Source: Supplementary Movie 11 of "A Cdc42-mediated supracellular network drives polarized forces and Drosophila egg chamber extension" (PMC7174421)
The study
The authors examine the actin and myosin network on the basal side of the follicle cells, the single-layered epithelium surrounding the Drosophila germline cyst, while the egg chamber elongates (stages 9-10). They use genetics, optogenetics and laser cutting to study its organisation, its mechanics and the role of the GTPase Cdc42.

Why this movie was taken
It is a tissue-scale laser-cutting experiment in a control egg chamber (no Cdc42DN transgene), dissected and mounted live under slight compression. Red is MyoII-mCherry (non-muscle myosin II); green is mCD8GFP, a membrane marker expressed in only some of the cells (clones). Single confocal view of the basal side. An infrared femtosecond laser cuts the basal actomyosin network along a line described as 100 µm (about ten cells), parallel to the anterior-posterior axis; cut lines were set horizontal in the image. The printed clock (min:s) runs from 00:00 to 01:01 over 62 frames, about 1 s apart. Scale bar 10 µm.

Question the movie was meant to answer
How do the basal myosin network and the labelled cell membranes behave after the cut, where, in which direction and how fast?

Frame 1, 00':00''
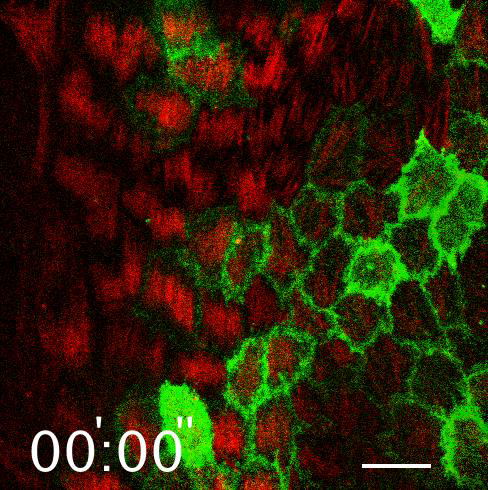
The follicle cells form a single-layered epithelium around the germline, and their basal surface faces the basement membrane. There, each cell carries parallel actin bundles decorated with non-muscle myosin II, running around the egg chamber's circumference. From other work, this myosin pulses over minutes at stages 9-10, and its contractility acts like a belt that restrains widening as the germline grows, so the chamber lengthens instead. The bundles are anchored to the matrix through integrins and end near cell borders, so whether tension passes from cell to cell is an open mechanical question. A cut along the anterior-posterior axis should sever the bundles crosswise: recoil would reveal circumferential tension, and the mCD8GFP membranes would show whether whole cells move with the network.

The tissue still looks intact, with no continuous myosin-free line. MyoII-mCherry forms basal patches, resolved in several cells into streaks running mostly across the anterior-posterior axis. Neighbouring cells differ strongly in myosin, consistent with unsynchronised pulsing, though tissue curvature through a single confocal plane probably contributes to the dim margins. Membrane-labelled cells keep closed outlines against their neighbours; one is labelled throughout, probably from high expression or a plane grazing its basal membrane.

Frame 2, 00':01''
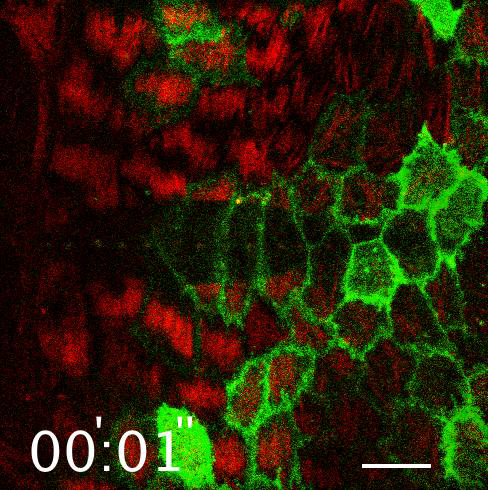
The cut has released circumferential tension in the basal network. Within about a second, MyoII vanishes from a band along the anterior-posterior axis, 11–12 µm wide where cut cells keep MyoII at their ends and up to 15 µm elsewhere, while tissue on either side moves apart around the circumference. This fast opening fits elastic recoil of pre-stressed bundles better than new motor contraction. Bleaching or destruction along the cut may contribute to the dark band, but cannot explain the displaced neighbours.

The nearest intact row shifts by 4–5 µm and cells several rows away by about 2.5–4 µm with their myosin patches largely intact, so tension is transmitted between cells, probably through junctions and the shared matrix. Displacement tapers toward both ends of the field, to 1–2 µm, although a row of fine laser marks runs on through the membrane-labelled cells with weaker myosin. Tension may be lower at the ends, but a finite cut is also expected to open most in its middle.

Within the gap, mCD8GFP borders remain continuous but stretch: one labelled cell lengthens from about 11 to 19 µm, with MyoII left at its two ends. The severed network has apparently pulled back inside cells that stay joined, rather than the epithelium tearing apart.

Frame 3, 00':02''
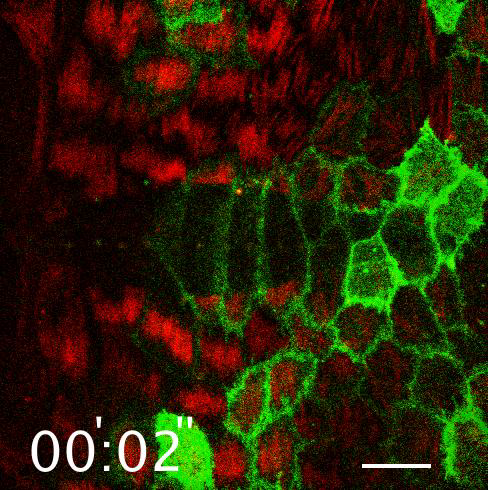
The basal network is still relaxing, but more slowly. The myosin-free band widens by about 4 µm, to roughly 16 µm, compared with about 11 µm in the first second. This decelerating recoil suggests that stored circumferential tension is being dissipated against viscous drag, probably from the cytoplasm, the neighbouring cells and their attachment to the basement membrane.

The cells flanking the cut move unequally, by about 2 µm on one side and 1–1.5 µm on the other, perhaps because tension or anchorage differs across the tissue. Cells several rows away on the more mobile side still move by nearly as much and keep their myosin patches, so they are carried along rather than individually collapsing. The mCD8GFP-labelled cells at the weak-myosin end barely shift.

Across the gap, labelled borders remain continuous and the spanning cell stretches further, to about 21 µm. MyoII shows no sign of returning to the gap, so no repair response is visible yet.

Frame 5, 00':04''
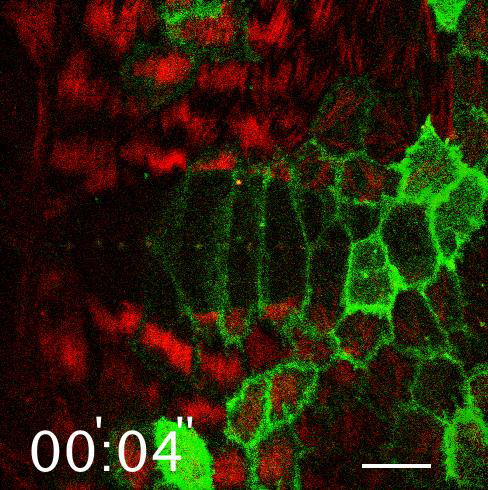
The severed basal network is still recoiling around the circumference, but the driving tension is running down. The myosin-free band widens from about 16 to 20 µm, roughly 2.4 µm in the first second and 1.6–1.9 µm in the next, compared with 4 µm in the second before. This continued slowing fits viscoelastic relaxation.

MyoII patches beside the cut have begun to narrow and brighten, their peaks about 5–20% higher than two seconds earlier, while their total signal rises by less than 10%. The same myosin packed into a narrower strip as the recoil compresses these cells is enough to explain this, though some active contraction could contribute.

The two margins retreat by about 1.5–2.4 µm, while labelled cells a few rows back on one side move 1–1.5 µm. Displacement therefore decays with distance, probably as matrix attachments and compression of intervening cells absorb it. At the weak-myosin end, labelled cells bordering the cut now shift by up to about 1 µm, so recoil there is slow and small rather than absent.

The mCD8GFP borders still bridge the gap, and the spanning cell reaches about 24–26 µm, its surface stretched between the separating margins. MyoII has not returned to the gap.

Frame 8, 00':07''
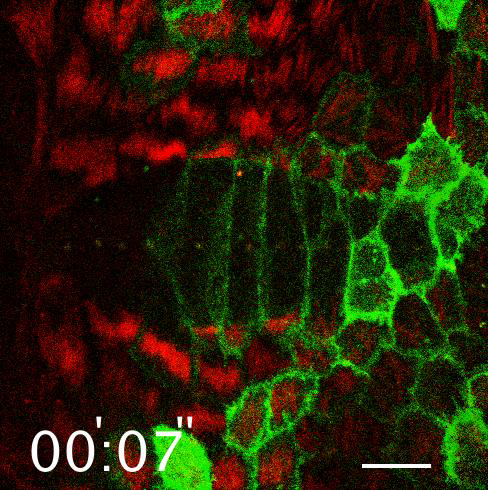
The cut network is still relaxing, with no sign of healing. The myosin-free band widens from about 20 to 24 µm in three seconds, at 1–1.5 µm/s, and the two margins now retreat almost equally, by roughly 1.6–2 µm each at mid-cut.

The movement spreads in a similar way on both sides. Cells about 12–19 µm behind the margins still shift by 0.7–1 µm, roughly half as far as the margins and keeping their shape. The rows between are therefore being compressed, but tension release reaches the more distant rows too, probably limited by matrix anchorage.

The spanning cell reaches about 28–29 µm, its mCD8GFP borders unbroken. MyoII stays inside its membrane-bound tip at the farther-reaching margin, supporting retraction within an intact cell. At the opposite margin, a neighbouring MyoII patch flattens against a straight edge and its peak brightens by several percent while its total signal stays level, as expected if compression packs existing myosin more tightly. Labelled cells at the weak-myosin end move by about 1 µm or less.

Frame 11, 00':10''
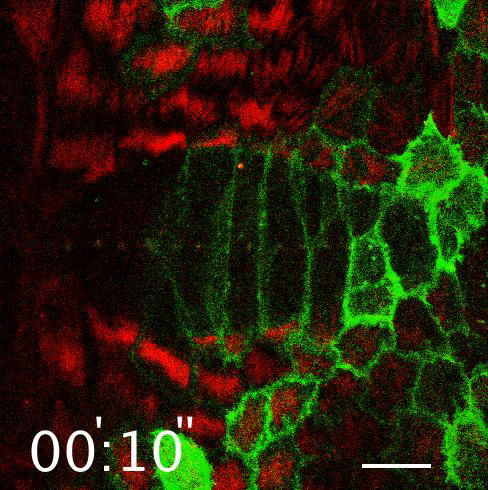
The severed basal network is still relaxing around the circumference, at only about 1 µm/s. The myosin-free band widens from about 24 to 27 µm over three seconds, with the margins retreating by a similar 1.3–1.7 µm at mid-cut. The long tail suggests that residual tension is working against viscous drag and matrix anchorage; steady motor activity in the retracted MyoII could sustain it too.

Cells one row behind either margin move about 1–1.3 µm, and those 13–19 µm back about 0.6–1 µm on one side and 0.5 µm on the other, so the nearest rows keep absorbing part of the displacement. The flattened MyoII patch at the margin is carried along without clearly thinning or brightening, which gives no support for a new contraction.

The spanning cell reaches about 31 µm, nearly three times its original length, with its labelled borders still continuous. The small mCD8GFP-labelled cells at the weak-myosin end lengthen by under 1 µm. No MyoII re-enters the gap.

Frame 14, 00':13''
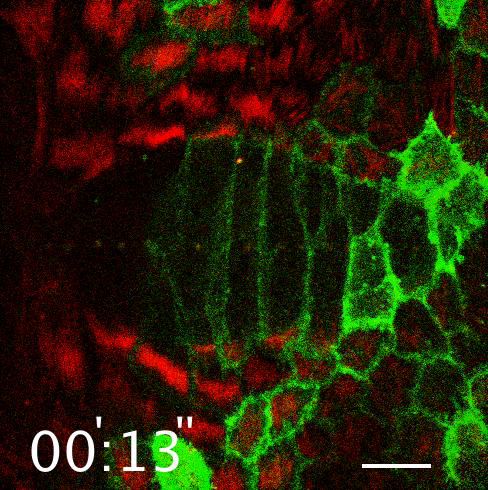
The basal network is still creeping open around the circumference, and the recoil keeps slowing: the myosin-free band widens by about 2–2.5 µm in three seconds, from 27 to roughly 30 µm, or 0.7–0.8 µm/s. Both margins retreat by 1–1.2 µm, with almost no displacement along the anterior-posterior axis, which is the pattern expected if the released tension lay mainly along the bundles.

Cells one row back move nearly 1 µm; those further away move 0.5–0.65 µm on one side, and the paired labelled cells on the other shift 0.6–0.8 µm. Neighbouring cells therefore still take up part of the movement, probably through compression and matrix anchorage. Intact marginal MyoII patches neither brighten nor condense further, and one retracted patch inside a cut cell starts to dim, so passive relaxation suffices, although steady motor pulling is not excluded.

The spanning cell reaches about 33–35 µm with continuous mCD8GFP borders. At the weak-myosin end, a swelling has formed on one brightly labelled border, possibly membrane bulging where cortical support is weak. No MyoII returns to the gap.

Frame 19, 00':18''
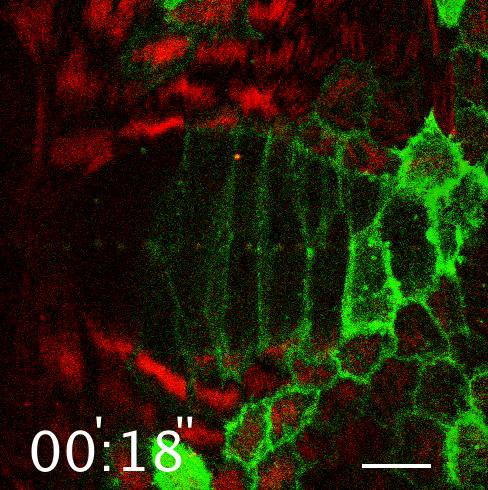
The severed basal network is nearing the end of its fast relaxation but has not reached rest. Over five seconds the myosin-free band widens by about 2.5–3 µm, to roughly 32 µm, or 0.5–0.6 µm/s, as the margins retreat about 1–1.6 µm each, still around the circumference. The remaining tension is probably nearly balanced by compressed neighbours and matrix anchorage.

On one side, cells one row back move about 1.2 µm and those further away 0.8–1 µm; on the other, the steps are about 1 µm and 0.4–0.8 µm. Displacement therefore still falls off with distance, and the rows near the gap are still being compressed as the tissue slows.

MyoII at the retracted ends of several cut cells looks fainter and more diffuse, while the brightest neighbouring patches persist. Some disassembly or a shift out of focus is possible; renewed contraction is not apparent. The spanning cell reaches about 35–36 µm with faint but continuous mCD8GFP borders. A labelled junction within the gap thickens into a bright bead, and the swollen border at the weak-myosin end rounds into a bulb, so strained membrane is probably gathering or blebbing locally. No MyoII returns to the gap.

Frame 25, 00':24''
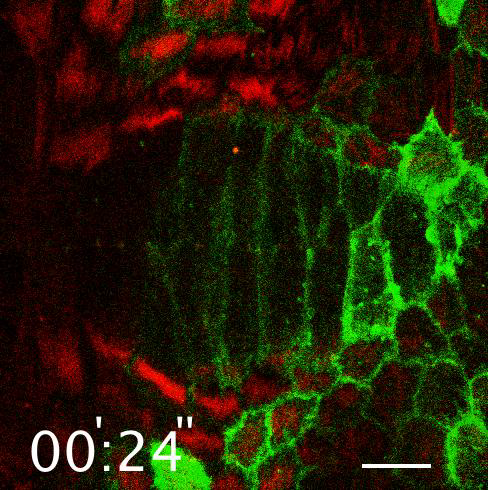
The severed basal network has slowed to a creep, still pulling apart around the circumference. The myosin-free band widens by about 2–3 µm in six seconds, to roughly 34–36 µm, or 0.3–0.5 µm/s, fastest at mid-cut. Cells one row back move 1–1.3 µm and more distant ones 0.3–0.9 µm, so displacement still decays with distance and the nearest rows go on compressing, probably because matrix anchorage holds the tissue behind them.

MyoII at the ends of cut cells fades further at both margins, by about a quarter at its peak, and the streak bordering the gap on one side also begins to dim, while the bright streak at the opposite margin persists. Local disassembly is plausible, but movement out of the focal plane could do the same.

The spanning cell reaches about 38 µm. Its mCD8GFP borders look fainter and more diffuse but can still be followed across the gap, and labelled cells at the weak-myosin end lengthen by about 1 µm. No MyoII reassembles in the gap.

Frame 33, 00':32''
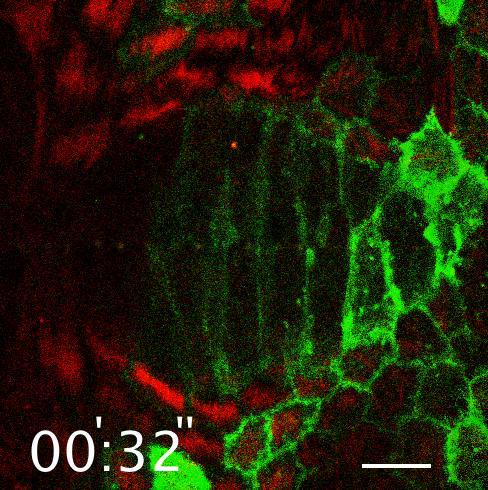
The severed basal network is still settling outward around the circumference, now at about 0.2–0.3 µm/s. The band between the intact MyoII streaks bordering the cut widens by a further 2 µm or so in eight seconds, to roughly 36 µm, with both margins retreating about 0.8–1.3 µm in small, steady steps. At mid-cut the zone without visible MyoII reaches about 41 µm, but part of that gain comes from fading rather than movement. The paired labelled cells one row back move about 0.7 µm, keeping their shape. A slow tail like this fits tissue creep against matrix drag, though continued pulling by the remaining myosin could also contribute.

In the cut cells, the faint MyoII patches nearest the gap fade further, and the streak at one margin dims, while the streak at the opposite margin stays bright. Photobleaching alone would not easily explain that difference; disassembly or loss of focus could.

The mCD8GFP borders still trace the stretched cells across much of the gap, but one now looks patchy and beaded, and a labelled ring about 2.5 µm across takes shape beside another. The basal membrane may be blebbing, thinning or tilting out of focus, and rupture is not shown. No MyoII reassembles in the gap.

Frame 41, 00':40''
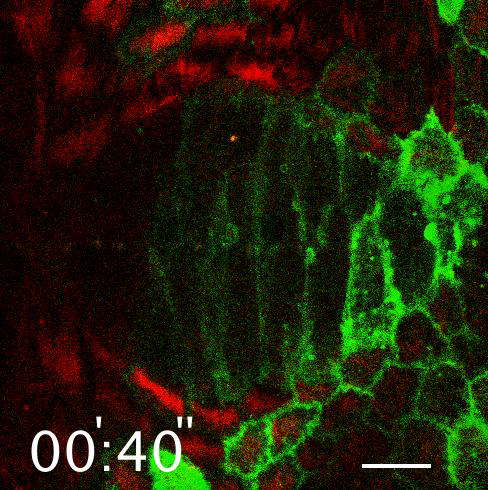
The severed basal network is still creeping apart around the circumference, at about 0.15–0.2 µm/s, a quarter to a third slower than in the previous eight seconds. The band between the bordering MyoII streaks widens by roughly 1.3 µm, to about 38 µm, with slightly faster separation at mid-cut: one margin retreats 0.7–1 µm and the opposite margin 0.5–0.8 µm. Intact cells behind them shift about 0.5–0.7 µm, including the paired labelled cells, so the rows next to the gap still absorb part of the movement. Slow viscous settling against the matrix suffices as an explanation, though residual myosin pulling may sustain it. The zone without visible MyoII at mid-cut is wider still, about 46 µm, because MyoII at the ends of cut cells has nearly faded from view.

Inside the gap, mCD8GFP borders grow fainter, and some now fade before reaching one margin. The labelled ring becomes sharper, a second ring about 1 µm across appears, and the bulb on the border at the weak-myosin end persists. These may be vesicles or blebs where membrane has lost cortical support or been damaged, but one plane cannot distinguish them. The flattened MyoII streak stays bright, and no myosin reassembles across the gap.

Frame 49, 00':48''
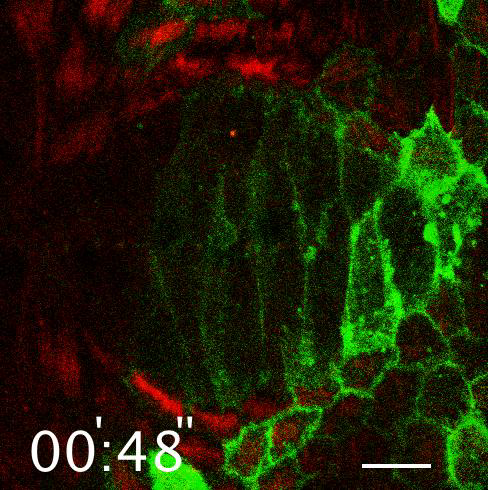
The basal network keeps creeping apart around the circumference, now at about 0.15 µm/s. The band between the bordering MyoII streaks widens by only 1.2–1.4 µm in eight seconds, to roughly 39 µm. One margin retreats about 0.6–0.8 µm and the other 0.5–0.6 µm. On that slower side, the paired labelled cells move nearly as far as the margin and keep their shape, so the tissue there is settling together with little new compression between rows. Most of the releasable tension has probably been spent, leaving slow yielding against the matrix, though weak myosin pulling could still contribute.

The MyoII streak at the slower margin stays bright without shortening, while faint myosin near the opposite margin remains diffuse; neither suggests a contractile repair response. Several mCD8GFP borders still run across much of the gap as thin, taut lines, though not all can be followed to both margins. The larger labelled ring is fainter but remains in place, and the bright bead at a junction within the gap and the bulb at the weak-myosin end persist. Lasting structures of this kind fit blebs or membrane gathered where support was lost better than chance focus changes. No MyoII reassembles between the margins.

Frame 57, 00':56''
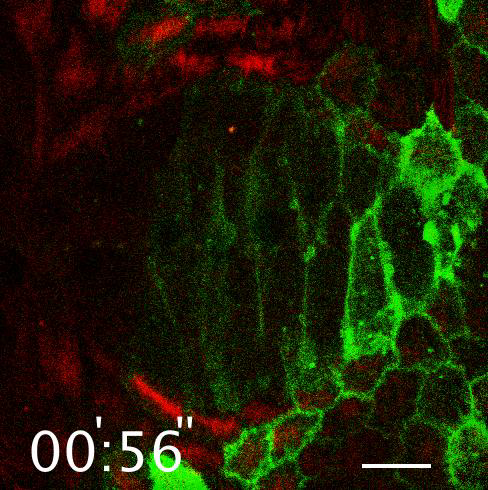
The severed basal network is still yielding around the circumference, but very slowly. The band between the bordering MyoII streaks widens by about 1 µm in eight seconds, to roughly 40 µm, or 0.12 µm/s, with both margins retreating about 0.5 µm. Nearly 80% of this opening had occurred by 18 s, so a fast elastic release has given way to a slow viscous tail, probably set by matrix attachment and tissue drag.

The paired labelled cells behind one margin move with it and keep their shape. At the weak-myosin end, the wedge-shaped labelled cell's tip and base move apart by about 0.3 and 0.4 µm, so it is still being stretched gently from both ends.

The flattened MyoII streak is carried outward without shortening or clearly brightening, and no myosin assembles in the gap, so there is still no contractile repair. Some mCD8GFP borders remain thin and straight, but several can be followed over only part of the gap, so one plane cannot show whether every cell still reaches both margins. The labelled ring, junction bead and bulb remain.

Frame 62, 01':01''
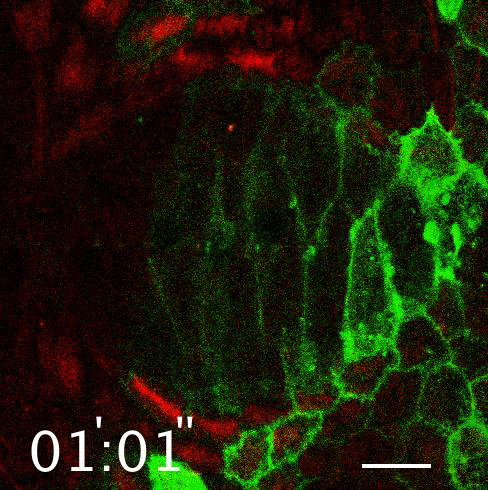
The severed basal network is creeping only slowly, with no reversal or healing a minute after the cut. Over five seconds the band widens by about 0.6 µm, at roughly 0.13 µm/s, to 40–42 µm between the intact MyoII patches on either side. Both margins contribute about equally, each retreating about 0.3 µm, and the paired labelled cells move by a similar amount. Released tension is now probably close to balanced by matrix anchorage and the compressed neighbours, but it has not come fully to rest. The zone without visible MyoII is wider at mid-cut, nearly 50 µm, because MyoII at the cut cells' ends has faded.

About half the opening was complete by 4 s, and it ran around the circumference, as expected if the parallel bundles hold tension shared across cells.

MyoII neither brightens at the margins nor re-enters the gap, though one minute is short compared with basal myosin pulses and cannot exclude later repair. Some mCD8GFP borders remain straight within the gap, and one reaches the paired cells, supporting at least partial preservation of cell contacts.

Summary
Follicle cells carry parallel basal actomyosin bundles running around the egg chamber. Before the cut (0 s), MyoII forms patches that differ from cell to cell, and the epithelium is continuous. Cutting along the anterior-posterior axis released circumferential tension: within 1 s, a myosin-free band 11–15 µm wide opened. Between the intact MyoII patches on either side it reached about 20 µm at 4 s, 32 µm at 18 s, 38 µm at 40 s and 40–42 µm at 61 s. Opening slowed from about 4 µm/s between 1 and 2 s to about 0.13 µm/s, which fits elastic recoil followed by viscous settling against neighbours and matrix, although steady motor pulling could contribute. Intact cells one row back were displaced and compressed, and rows further away moved roughly half as far, so tension and movement pass between cells. mCD8GFP borders stretched across the band while MyoII retracted toward the cell ends, so the network recoiled largely within joined cells. MyoII at those ends then faded, leaving a mid-cut zone of nearly 50 µm without visible MyoII. Some borders became fragmentary later, leaving full membrane integrity uncertain. MyoII did not reassemble in the band.

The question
The network and membranes on both sides moved away from the cut, around the circumference, fastest in the first seconds (0 to 4 s) and still creeping slowly at 61 s. About half the opening was done by 4 s and three quarters to 80% by 18 s. Displacement was largest mid-cut, smaller in more distant rows, and least toward both ends of the field, including the weak-myosin end although laser marks run through it. Borders crossing the cut lengthened instead of simply retracting (4 and 18 s). The movie answers where, in which direction and how fast clearly for this egg chamber. It answers only partly what sets the tension: it has no myosin inhibition or replicate, and mounting compression may add stress. In a companion movie of another control egg chamber, cut across this axis, the slit was only about 3–5 µm wide after a minute. That supports tension being much higher around the circumference, as reported from this kind of experiment, where one large opening was also taken as evidence that cells share tension (PMC7961075).

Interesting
First, MyoII patches beside the cut flatten into narrow streaks along the anterior-posterior axis. One thinned from about 2.5 to 1.4 µm by 18 s and its peak brightened by about 30% by 7 s, with little change in total signal, then faded; the streak at the opposite margin stayed bright to 61 s, while MyoII in several cut cells faded from about 10 s. Neighbours are probably passively compacted while severed bundles disassemble. I am confident of the compaction but not of the cause of fading, because focus may shift. Z-stacks with F-actin and Rho-activity reporters, with and without ROCK inhibition, would test it.

Second, a membrane bulb swells on a border at the weak-myosin end from about 10 s and keeps growing to 61 s, a bead forms at a junction in the gap by 18 s, and a ring about 2.5 µm across forms at about 28–32 s and persists. They could be blebs where membrane detached from its cortex, or laser damage; confidence is high for the structures, low for the cause. Cortex and membrane-integrity dyes, with a sub-cutting laser dose, would separate these.

Third, faint spots 3–4 µm apart along the cut line, absent before it, stay nearly fixed while the margins separate (4 and 18 s). Their regular spacing makes laser marks very likely. They may lie on a basement membrane that did not open, but confidence in that is low, since the midline of a symmetric recoil should also stay still. Cutting with labelled collagen IV would test it.

